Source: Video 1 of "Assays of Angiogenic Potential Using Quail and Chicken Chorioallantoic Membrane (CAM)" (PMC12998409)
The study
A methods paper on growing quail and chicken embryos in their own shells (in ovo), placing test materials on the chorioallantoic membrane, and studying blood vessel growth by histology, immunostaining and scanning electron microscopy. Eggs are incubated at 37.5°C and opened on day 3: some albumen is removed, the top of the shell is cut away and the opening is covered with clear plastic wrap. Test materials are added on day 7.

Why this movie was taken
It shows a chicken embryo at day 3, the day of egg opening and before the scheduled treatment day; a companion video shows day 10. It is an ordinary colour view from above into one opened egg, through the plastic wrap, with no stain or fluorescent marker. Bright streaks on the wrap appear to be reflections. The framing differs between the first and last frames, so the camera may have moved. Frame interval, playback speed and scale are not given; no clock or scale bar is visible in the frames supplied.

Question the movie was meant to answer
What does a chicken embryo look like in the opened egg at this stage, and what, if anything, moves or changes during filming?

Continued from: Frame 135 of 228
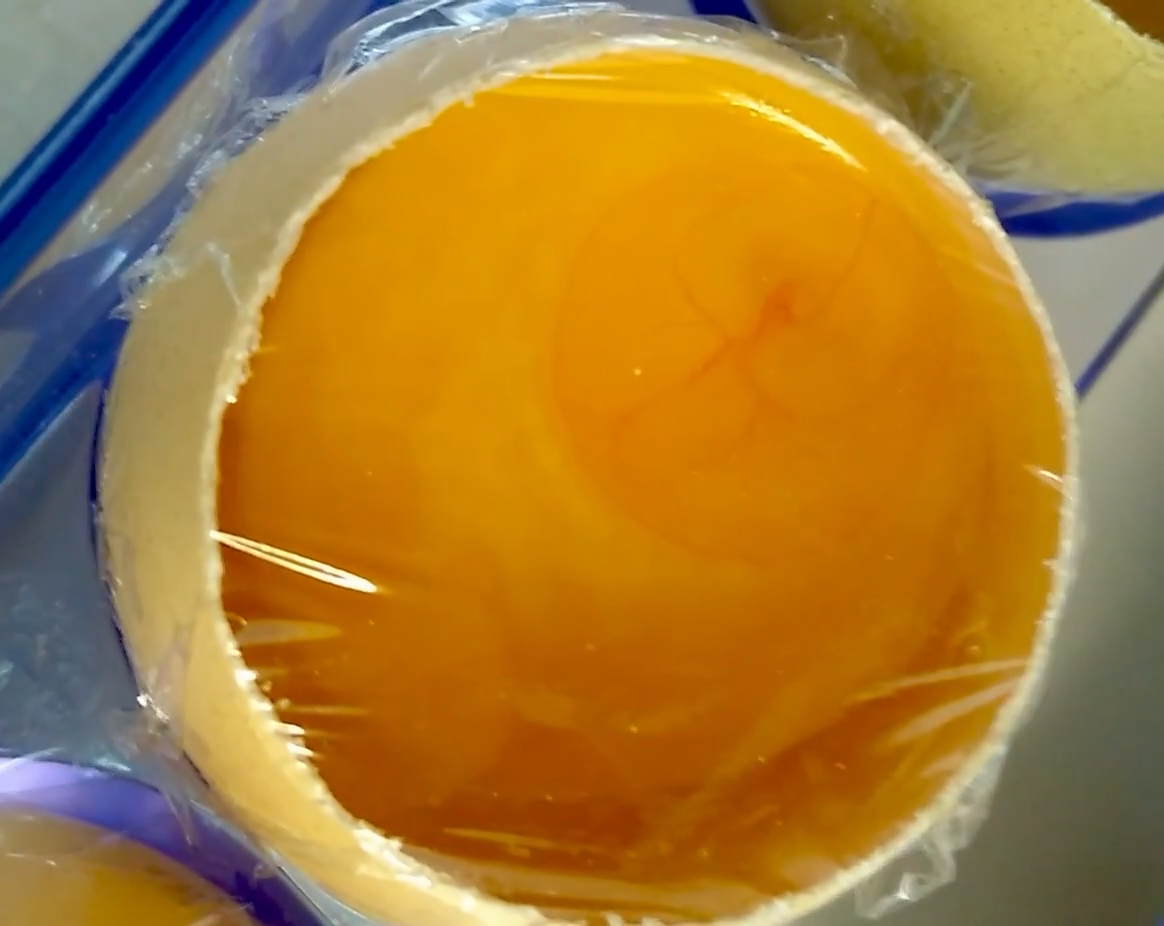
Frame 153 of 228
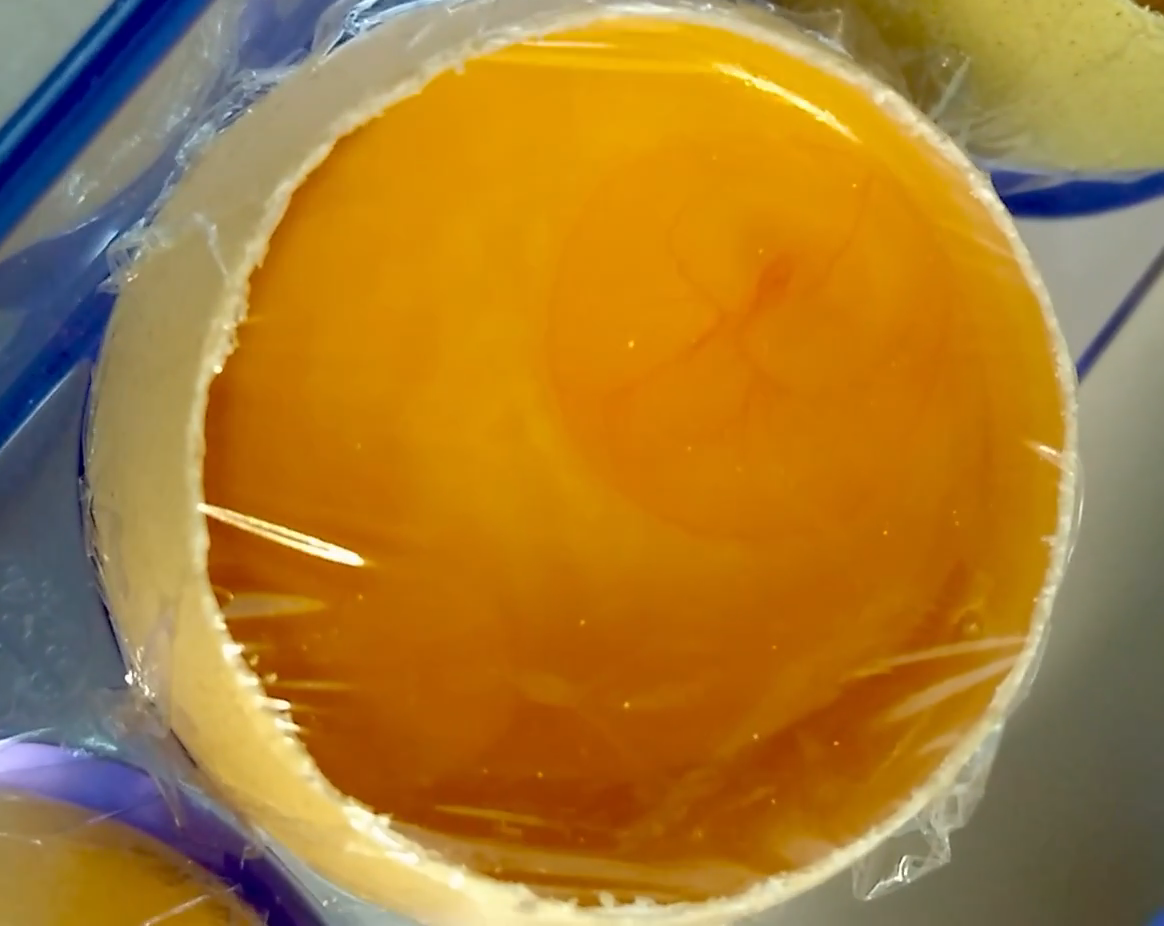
The heart completes its refilling just after frame 135 and beats on through this interval. The bulging segment is full at about 137, emptied by 142, full again at 147 to 148 and emptied by 153, when blood forms an oval in line with the vitelline trunk. The order is clear frame by frame, and the cycle is again about 11 frames long, so the heart refills after each contraction without a missed beat.

In chick hearts of this age, formed valves are still absent; swellings of cardiac jelly, the endocardial cushions, come together as the wall contracts and limit backflow (PMC3402486). That probably helps keep blood moving one way here, though flow itself is not resolved.

A fine vitelline branch beside the embryo can be followed farther at 153, but it joins the same trunk, so better focus is likelier than filling or growth. The embryo shows no separate body movement and no visible bleeding.

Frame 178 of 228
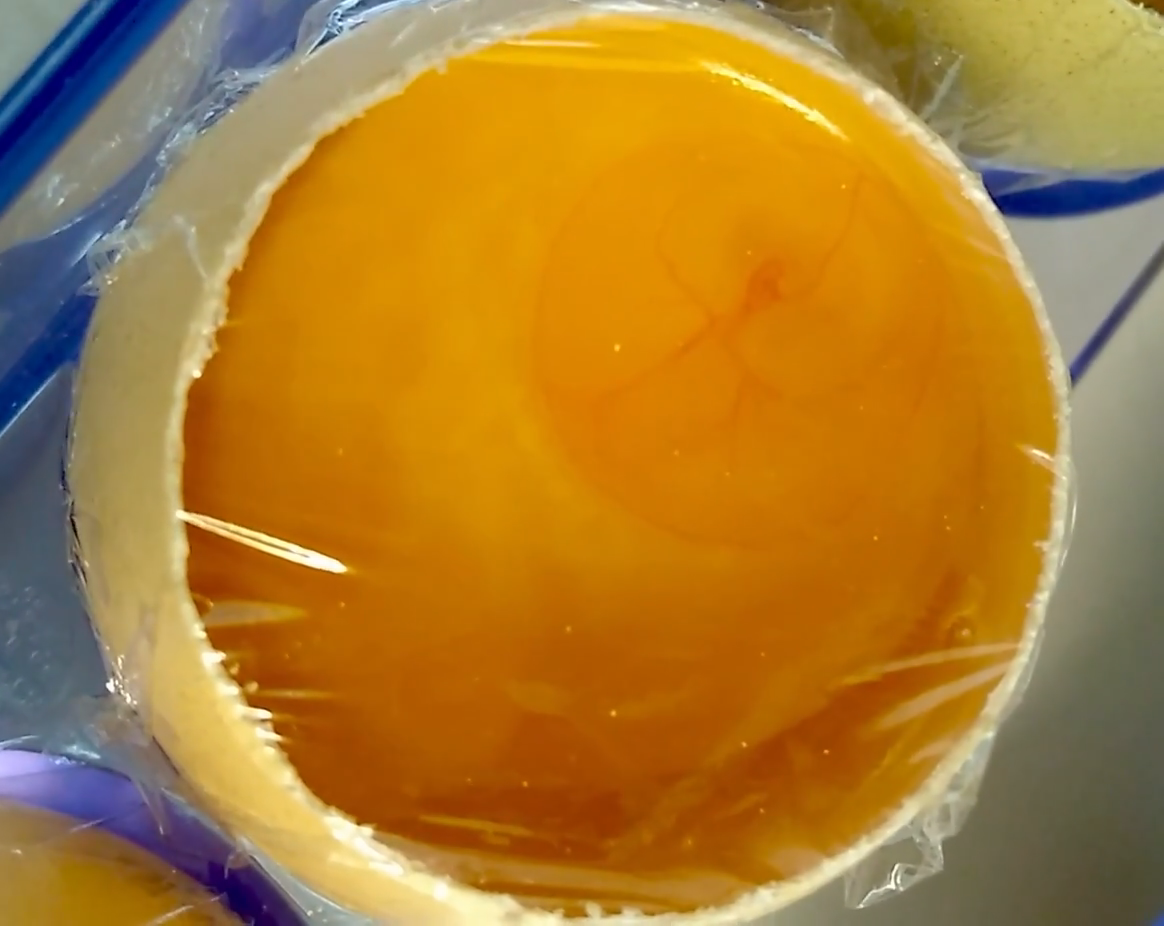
The heart goes from an emptied bulge at frame 153 to a nearly full one at 178, having beaten twice in between. The bulging segment fills near 159 to 160 and again at 169, and blood lies in a slim oval along the vitelline trunk at 164 and 174. By 178 the segment is refilling, and the loop looks like an open hook with a paler gap. The gap is probably the space between the two limbs of the looped tube, exposed as blood leaves the segment farther along the loop and collects in the bulge. In chick embryos, this bending brings the inflow and outflow ends close together before the chambers are divided. The spacing remains about 10 to 11 frames.

The vitelline branches and probable sinus terminalis stand out better at 178, yet detail outside the egg is crisper too, so sharper imaging is likelier than vessels filling or growing. Their connections are unchanged, with no visible bleeding, and the embryo shifts only with its shell.

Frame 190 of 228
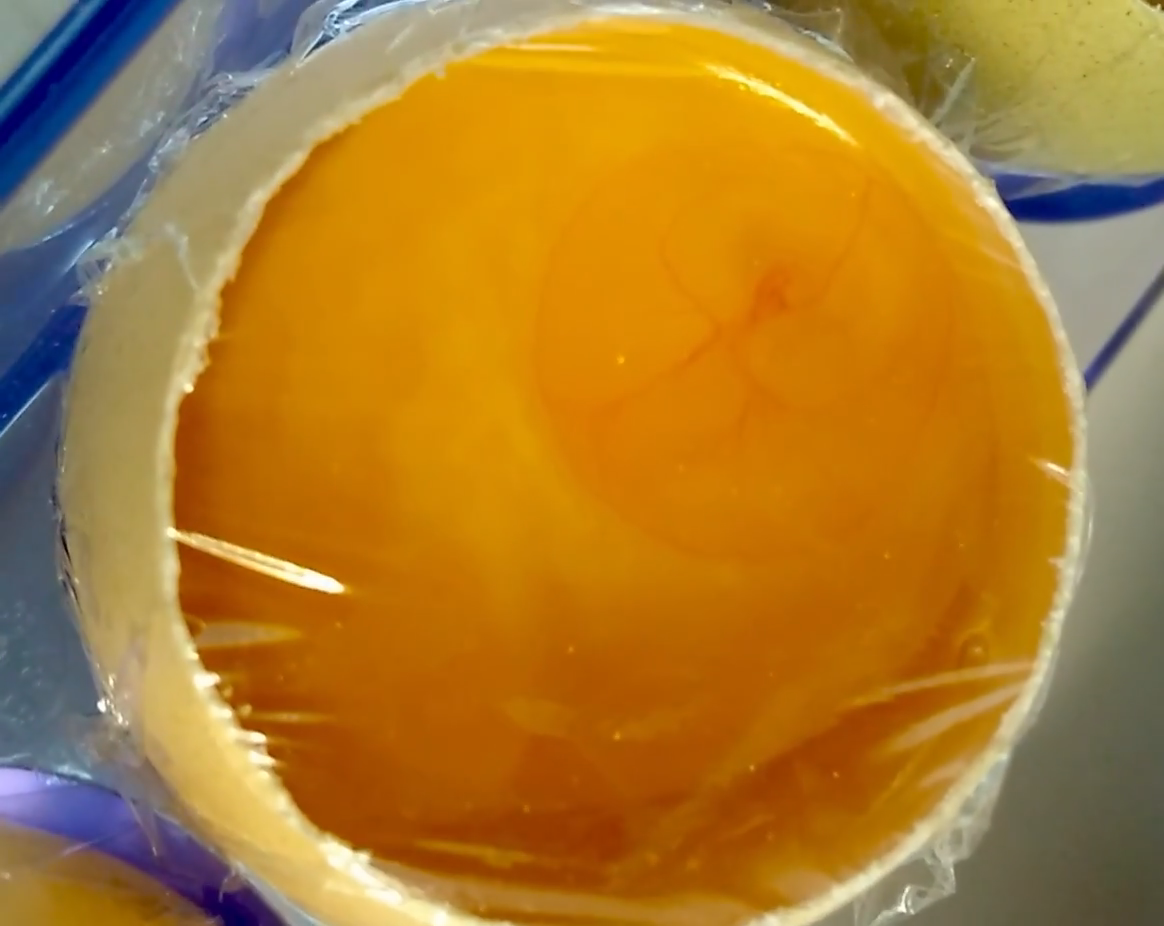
The heart goes through one whole beat between frames 178 and 190. The hook of 178 becomes a full, compact wedge by about 180, broadest on the side away from the vitelline trunk. It then empties to a narrow oval along the trunk by 185, and the same segment is full again at 190. The start and end look alike because the interval is close to one cycle, not because the heart has held its shape. Refilling of one segment explains this best, possibly with some twisting of the loop.

The vitelline trunk and branches keep their calibre and connections while the heart changes. That does not mean they lack a pulse: each beat may stretch the vessel walls too little to see at this magnification. Some outlying branches and the lower marginal arc look fainter at 190, but softer imaging is likelier than emptying. No bleeding or separate body movement is visible.

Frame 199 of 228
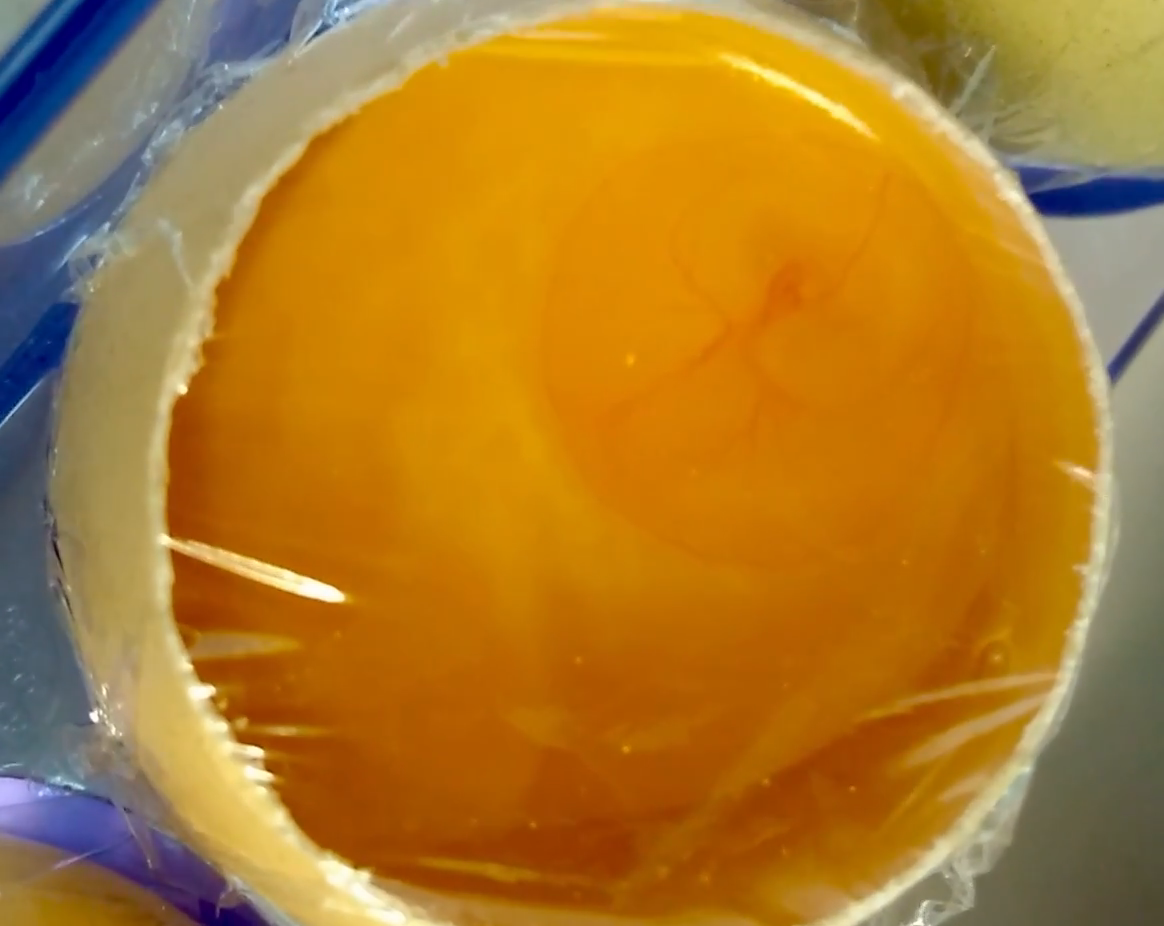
The heart empties the bulging side of its loop and begins to refill it, so beating continues. The wedge of frame 190 is already shrinking at 193, and by 195 the bulge has gone and blood forms a narrow oval in line with the vitelline trunk. From about 197 the bulge builds again, and it is dense at 199. Across the film's beats so far, this segment empties about twice as fast as it refills, roughly 2 frames against 4 for most of the change. That fits a quick muscular squeeze followed by slower filling.

The segment farther along the loop darkens as the bulge empties. In chick hearts of this age, slow conduction through the atrioventricular canal lets the atrium contract fully before the ventricle (PMC5715694). Such a delay could underlie these alternating forms, but the chambers remain unidentified.

The vitelline trunk looks slightly bolder at 199, but the whole egg is also imaged a little larger, so this is not evidence of a pulse. The branches keep their connections, with no visible bleeding or separate body movement.

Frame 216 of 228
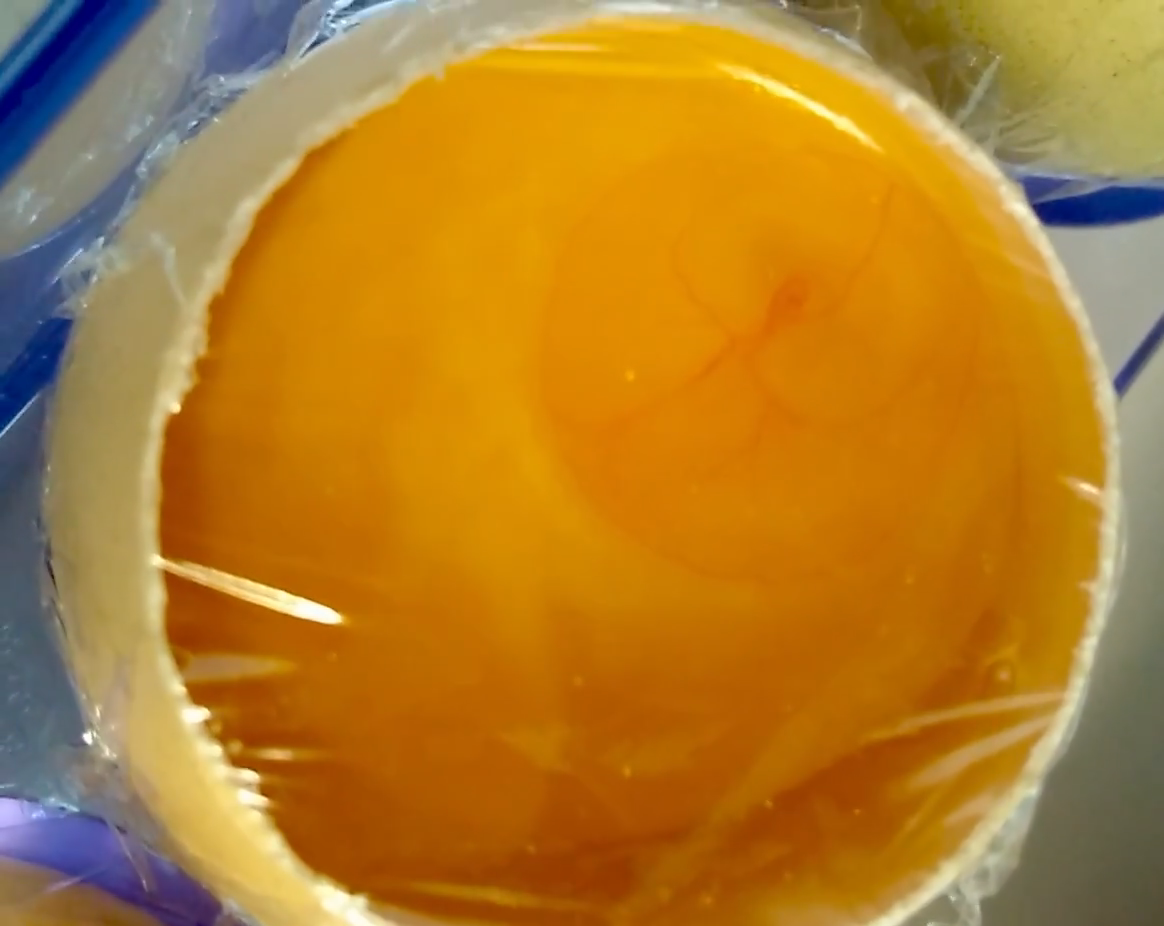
The heart keeps shifting blood around its loop at an even pace and ends this interval as a small, narrow oval at the head of the vitelline trunk. The bulge seen at frame 199 is fullest at 201 to 202 and has emptied to an oval by 205 to 207. It fills again to a broad triangle at 212 to 213 and has drawn in by 216. The two full forms are 11 frames apart, as in earlier beats, so the rhythm is regular.

The heart muscle cells generate this rhythm themselves: in chick embryos of this age the heart beats before nerves control it.

The vitelline branches and probable sinus terminalis keep their connections. The lower marginal arc and a branch beside the embryo are easier to trace at 216, more likely from sharper imaging than from filling. In other chick studies, flow remodels yolk-sac vessels over hours, so a fixed layout is expected here. No bleeding or separate body movement is visible.

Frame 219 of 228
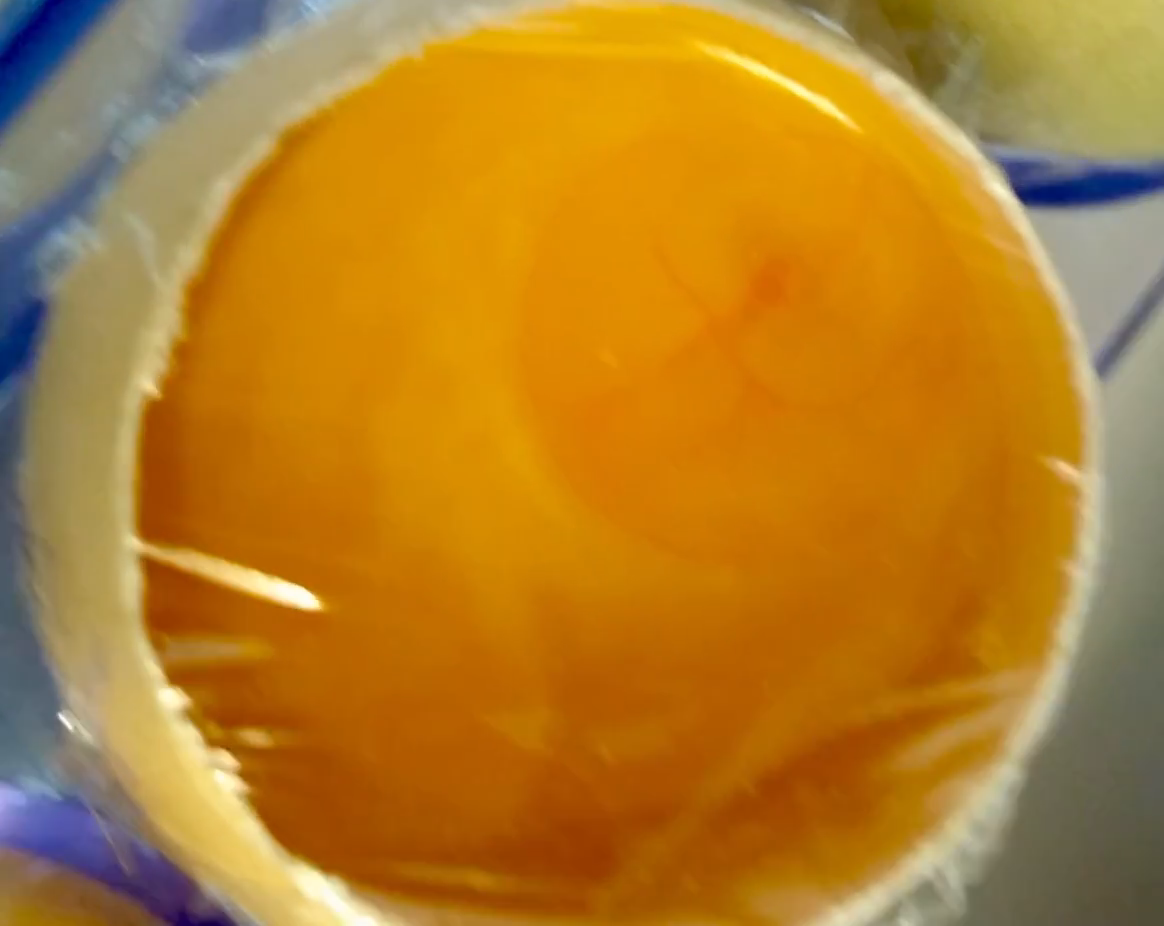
The circulation shows no change here that can be credited to the embryo. The heart keeps its narrow oval through frame 217, then looks broader and rounder by 219. Refilling of the loop would do this, but the camera moves at the same moment and smears the shell rim too, so this widening should not be counted as a beat.

The same smear explains why the vitelline branch beyond the heart seems to vanish at 219 and the main trunk fades. Both run across the direction of movement, while a branch running roughly along it can still be followed. Real emptying of one branch would need local constriction or blockage, and in chick embryos of this age the yolk-sac vessels are only starting to gain smooth muscle, so selective closure this fast is unlikely. The vessels were continuous at 217, and no pooled blood appears around them, so the circuit is probably intact.

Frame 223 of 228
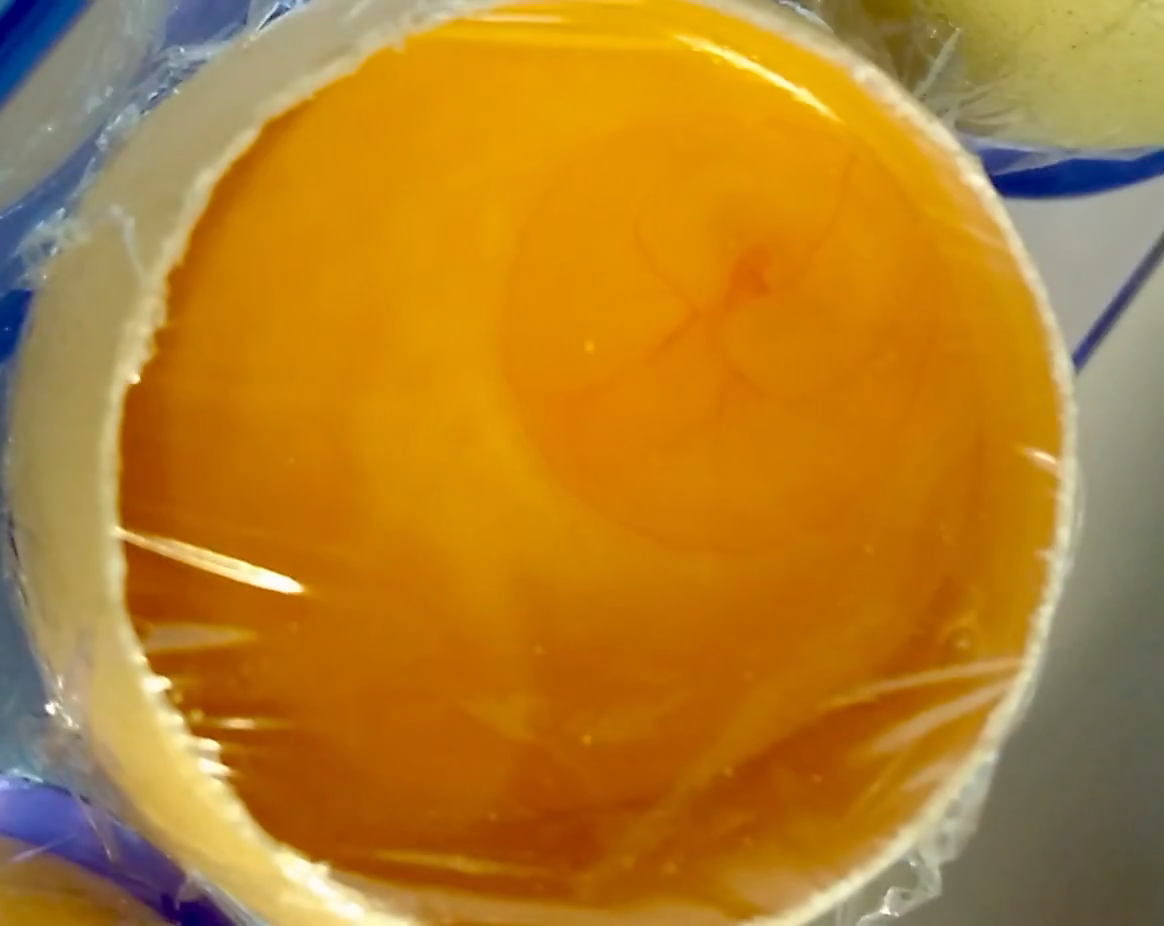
The yolk-sac circuit is intact: the branch beyond the heart, lost in the smear at frame 219, is traceable again by 220 and runs clearly toward the disc margin at 223. The main trunk and the other branches return with it, on the same connections. A vessel that had truly closed would have had to reopen just as the shell rim sharpened, so this supports motion smear and argues against constriction. The branch is unbranched and even in width, so it could be an anterior vitelline vein, which in chick embryos of this age links the marginal vein to the embryo (PMC10586597), although flow direction is not visible. It meets the heart close to the bulging segment, so that segment may lie toward the inflow end, but this is a guess.

The heart goes on beating. The rounded focus at 219 becomes a compact triangle by 222 to 223, with blood in the far-side bulge and a slightly paler centre. Part of that change is recovered sharpness, but the full bulge comes about 11 frames after the one at 212, as the rhythm predicts. No bleeding or separate body movement is visible.

